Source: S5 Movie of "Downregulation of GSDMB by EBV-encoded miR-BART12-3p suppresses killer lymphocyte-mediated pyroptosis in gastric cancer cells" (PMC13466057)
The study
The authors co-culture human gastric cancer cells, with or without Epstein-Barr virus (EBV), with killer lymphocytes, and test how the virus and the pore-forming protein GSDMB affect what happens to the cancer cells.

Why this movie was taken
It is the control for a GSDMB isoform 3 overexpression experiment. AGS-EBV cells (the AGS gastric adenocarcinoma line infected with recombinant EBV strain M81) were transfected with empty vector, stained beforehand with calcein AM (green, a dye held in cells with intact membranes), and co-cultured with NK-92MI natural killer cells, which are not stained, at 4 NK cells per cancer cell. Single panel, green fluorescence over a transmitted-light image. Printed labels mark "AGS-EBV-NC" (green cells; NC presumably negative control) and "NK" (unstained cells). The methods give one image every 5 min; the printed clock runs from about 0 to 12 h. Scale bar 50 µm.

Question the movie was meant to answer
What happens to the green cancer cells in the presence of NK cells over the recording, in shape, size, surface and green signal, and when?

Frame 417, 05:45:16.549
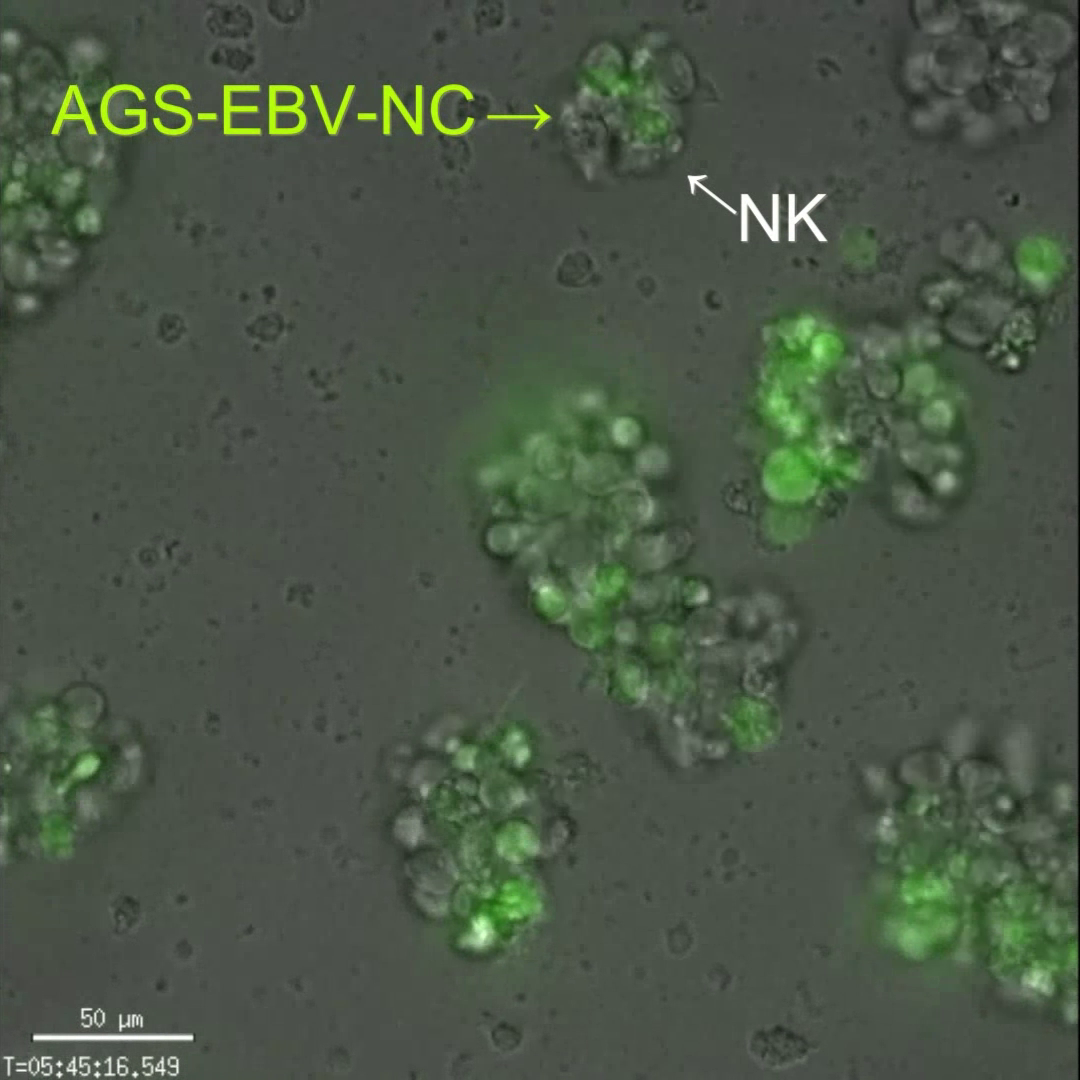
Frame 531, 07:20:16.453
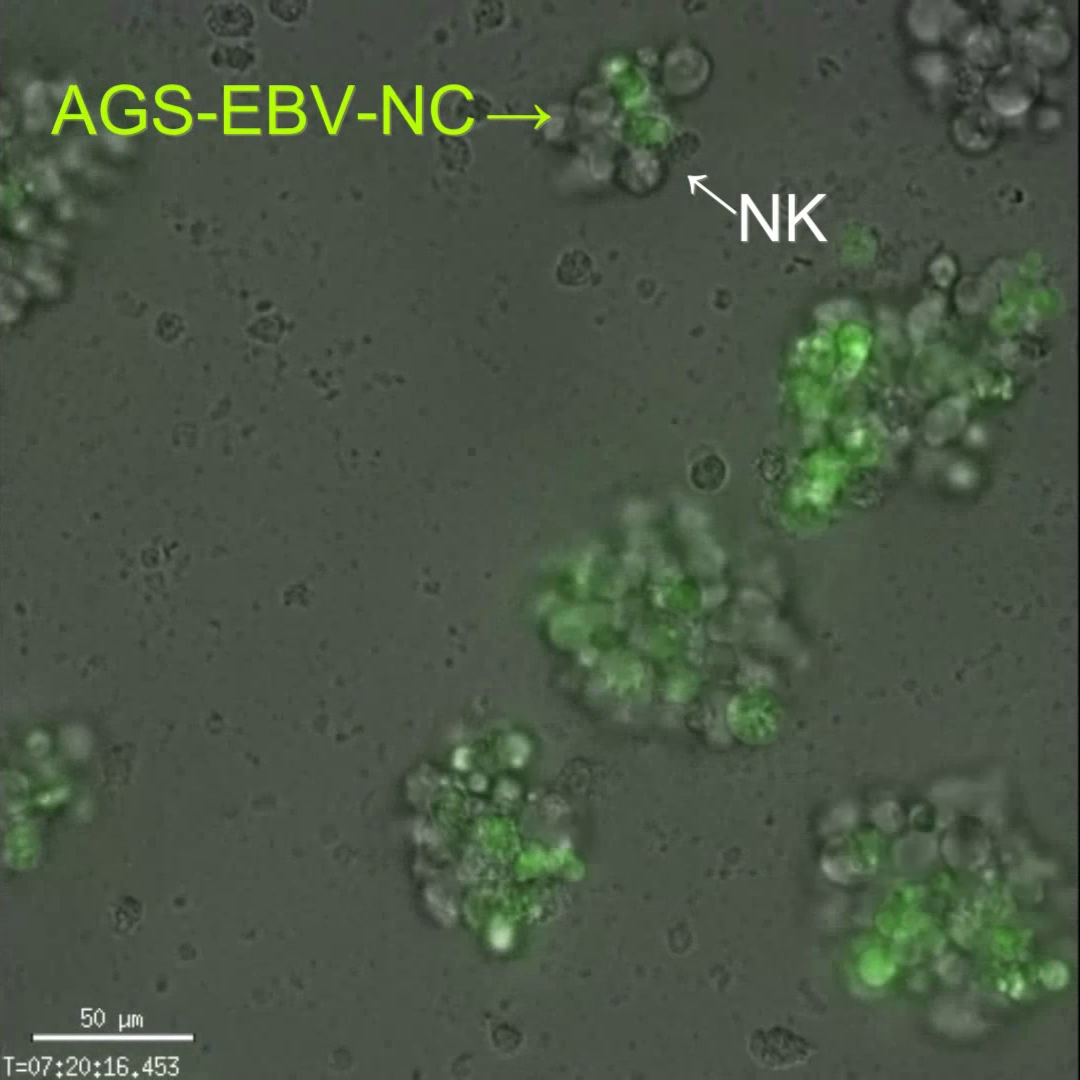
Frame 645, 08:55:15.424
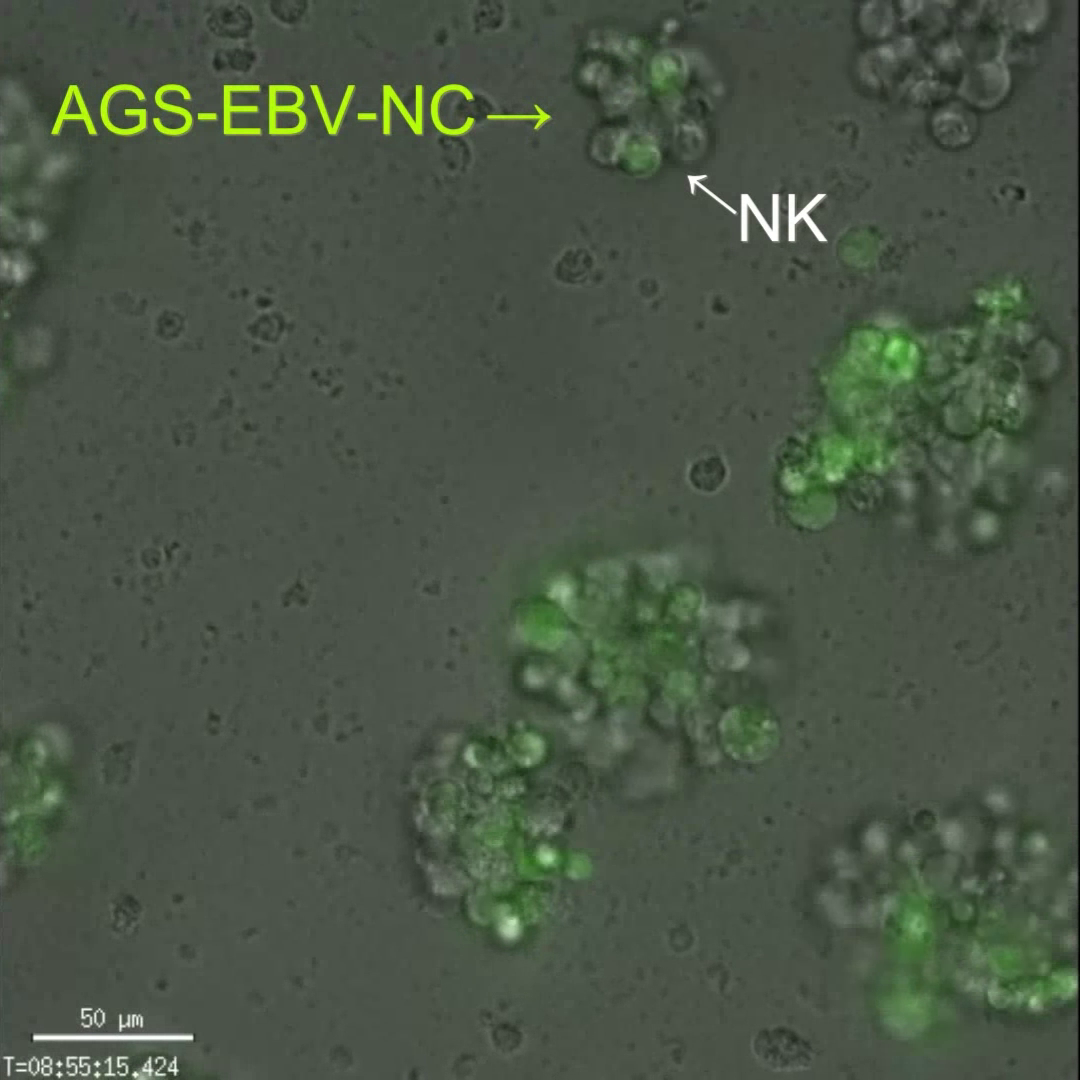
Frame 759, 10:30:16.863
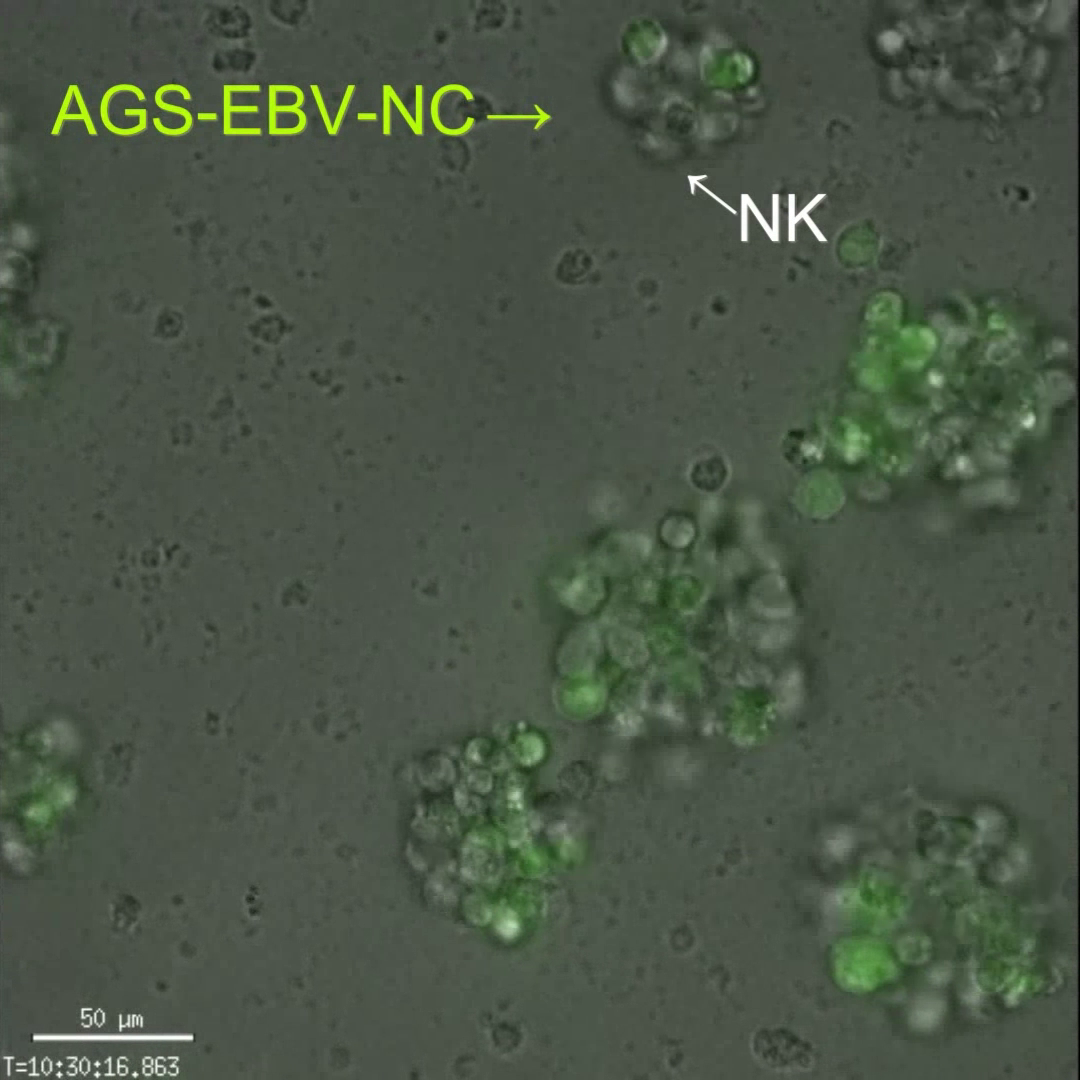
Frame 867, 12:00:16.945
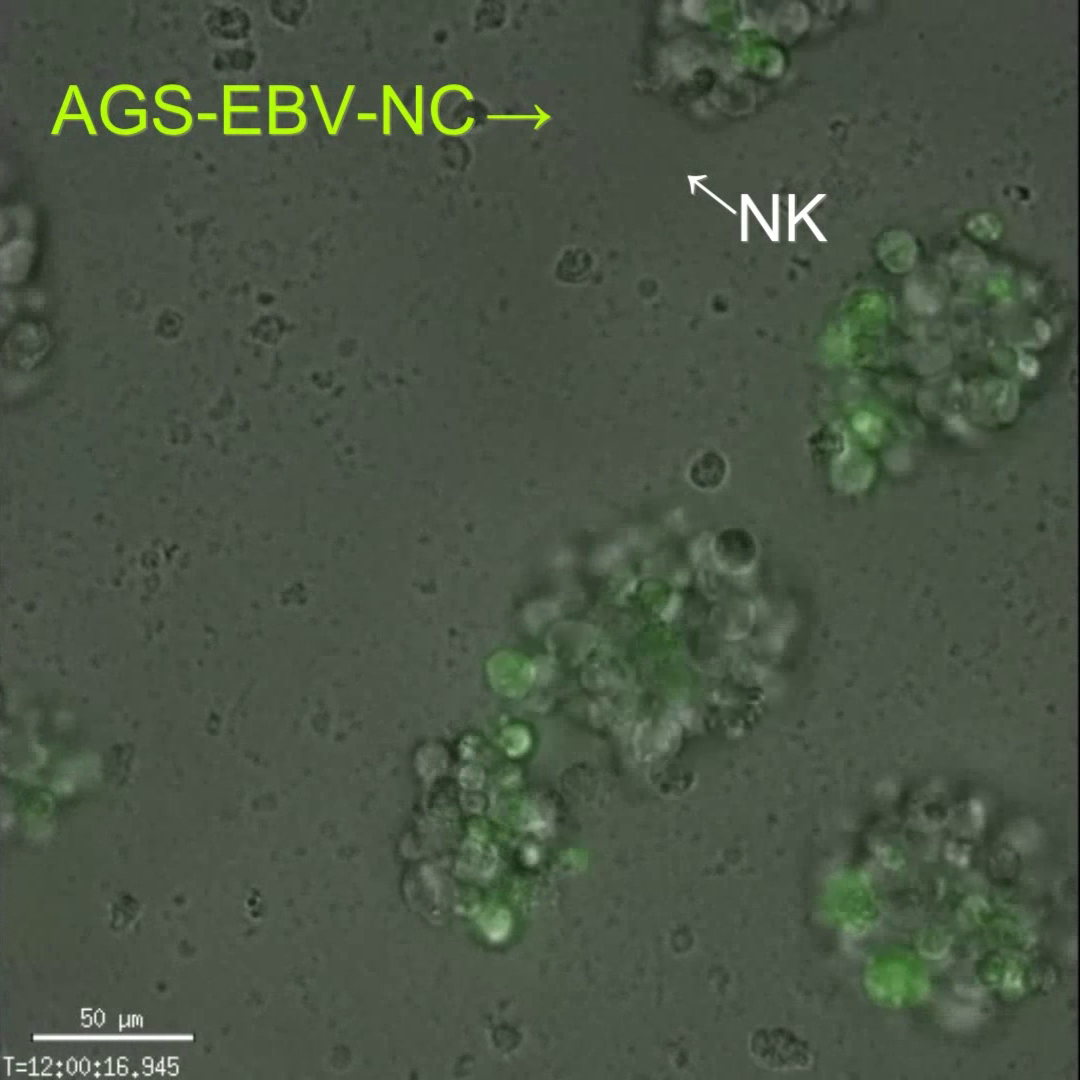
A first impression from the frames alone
Smooth, pale, balloon-like bodies appear inside the spheroid only after about 9 h. Seen: round to oval, smooth-edged bodies with faint or no clear calcein become distinct in the spheroid from about 9 h, roughly 12-20 µm on the contact sheets; they were not obvious there earlier. Inference: they may be a slow, delayed form of the dim balloons noted in the companion isoform 3 recording, made by endogenous GSDMB or secondary necrosis. They could also be swollen NK cells or intact cells brought into focus as the spheroid turns. If they are balloons, the control differs from the test condition in timing and frequency, not in kind.

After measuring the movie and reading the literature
Late pale "balloons" are probably ordinary killer cells
Smooth pale bodies in a late cell clump are no larger than the unstained killer cells, show no green above their surroundings, and have look-alikes in the same clump hours earlier, so they are weak evidence for a delayed swelling death of the cancer cells, although no single body could be traced to its origin.

No body in this clump could be followed unbroken to its parent (0 of 11), so identity is inferred throughout.

In this control, killer cells without dye gather calcein-loaded cancer cells into rounded clumps. The first reader saw smooth pale bodies in one clump from about 9 h and suggested a slow version of the balloons produced by GSDMB isoform 3.

The bodies exist: round or oval outlines with grey interiors are plain at frames 657-813. The late onset is not confirmed. Look-alikes are in the same clump at about 5.5-5.9 h. Of nine measured there, two are of the full size and seven are at the smallest size the fit allows. More are visible near 7 h and before 9 h. A coarse count of pale rings shows 13.0, 10.3, 11.7, 12.6 and 14.7 per image in successive windows: no step at 9 h, but a mild late rise while green rings decline. The clump's fine detail is lowest shortly before the bodies were noticed, by about 9%, so a change in focus may add to the impression.

The features fit killer cells better than balloons. All 11 late bodies sampled are 15.8 µm or less; five well-fitted free killer cells are 13.9-17.7 µm. None of 11 is greener than its surroundings by 10 units, whereas 7 of 8 balloons in S6 and 6 of 6 labelled cells late in the same clump are. A nearly unlabelled cluster in the same field holds the same smooth bodies. S6 balloons are evenly green and project into open medium.

Several results count against me. Cancer cells start at a similar size, so size does not separate them from killer cells. Green inside the bodies is higher than in the unlabelled cluster (18-30 against 6-9), which haze or traces of dye could cause. One body of 11 has granular green in a pale rim, and S11, another AGS-EBV control, contains dim granular swollen cells. Dying cancer cells that lost dye are therefore a real rival, about 20%, and killer cells about 70%. Delayed GSDMB balloons are about 5%; their cause was not tested in any way.

The paper's Fig 4C marks this control as non-pyroptotic with roughly 5% pyroptotic cells; the passages read do not mention the late bodies. Killer cells settling in tumour masses are known. I find nothing new established: the claimed late appearance is best read as ordinary cells noticed late.

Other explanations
1. AGS-EBV cells that lost most calcein (pale ghosts, secondary necrosis): about 20%. For: mean aggregate green falls from about 28 to 20; pale-rimmed body with granular green near x 620, y 680 at 657-717 (J, +7.5, the highest of 11); dim granular large cells in S11 at frames 700-1453. Against: 10 of 11 sampled bodies are +3 or less; no labelled cell was seen to turn into one (0 conversions seen, but tracking was too poor to make that strong).
2. Delayed GSDMB balloons: about 5%. For: the paper scores a few percent pyroptotic in this control. Against: S6 balloons are evenly green, weak in transmitted light and project into free medium within about 1.3 h. A dye-free old balloon is not excluded.
3. Swollen or dying NK cells: about 4%; no enlargement over starting NK cells in 11 of 11.
4. NK cells inside cancer cells: about 1%; cannot be told from overlap in one plane.

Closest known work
Nearest: PMC4422268 (opened in part): NK cells gather at the edge of and infiltrate labelled tumour spheroids as these are destroyed, over 1-2 days. Same: unlabelled NK cells in a labelled tumour mass that loses dye. Differs: preformed cervical carcinoma spheroids, primary NK cells, flow cytometry. Left as new here: nothing established.
PMC13466057 (source, opened in part): same recording; few pyroptotic cells; bodies not mentioned.
PMC10154425 (opened in part): isoforms 3 and 4 cause lytic death with NK-92; swelling with active N-termini. Differs: HEK293T and SKBR3; no late pale bodies in the passages read.
PMC9016064 (opened in part): NK92MI cells enter liver cancer cells at 4:1. Cell-in-cell is not shown here.

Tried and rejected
Unrestricted ring detector: too many small false circles in the aggregate. Restricted detector (radius 17-29 px): usable for coarse counts only, sizes censored at 10.8 µm. Seeded fits failed for 4 free NK seeds (three at 7.6 and one at 10.1 µm, the latter a small dark granular cell) and one S6 seed; these were discounted by eye, which is a choice in favour of my reading. With all 10 NK seeds the median is 13.0 µm. In a check seven of nine early bodies sit at the fit floor. Global focus loss as a full explanation rejected: fine detail changes only about 9%. The main body could be followed from 717 back to about 651-657, with a probable match at 609-627.

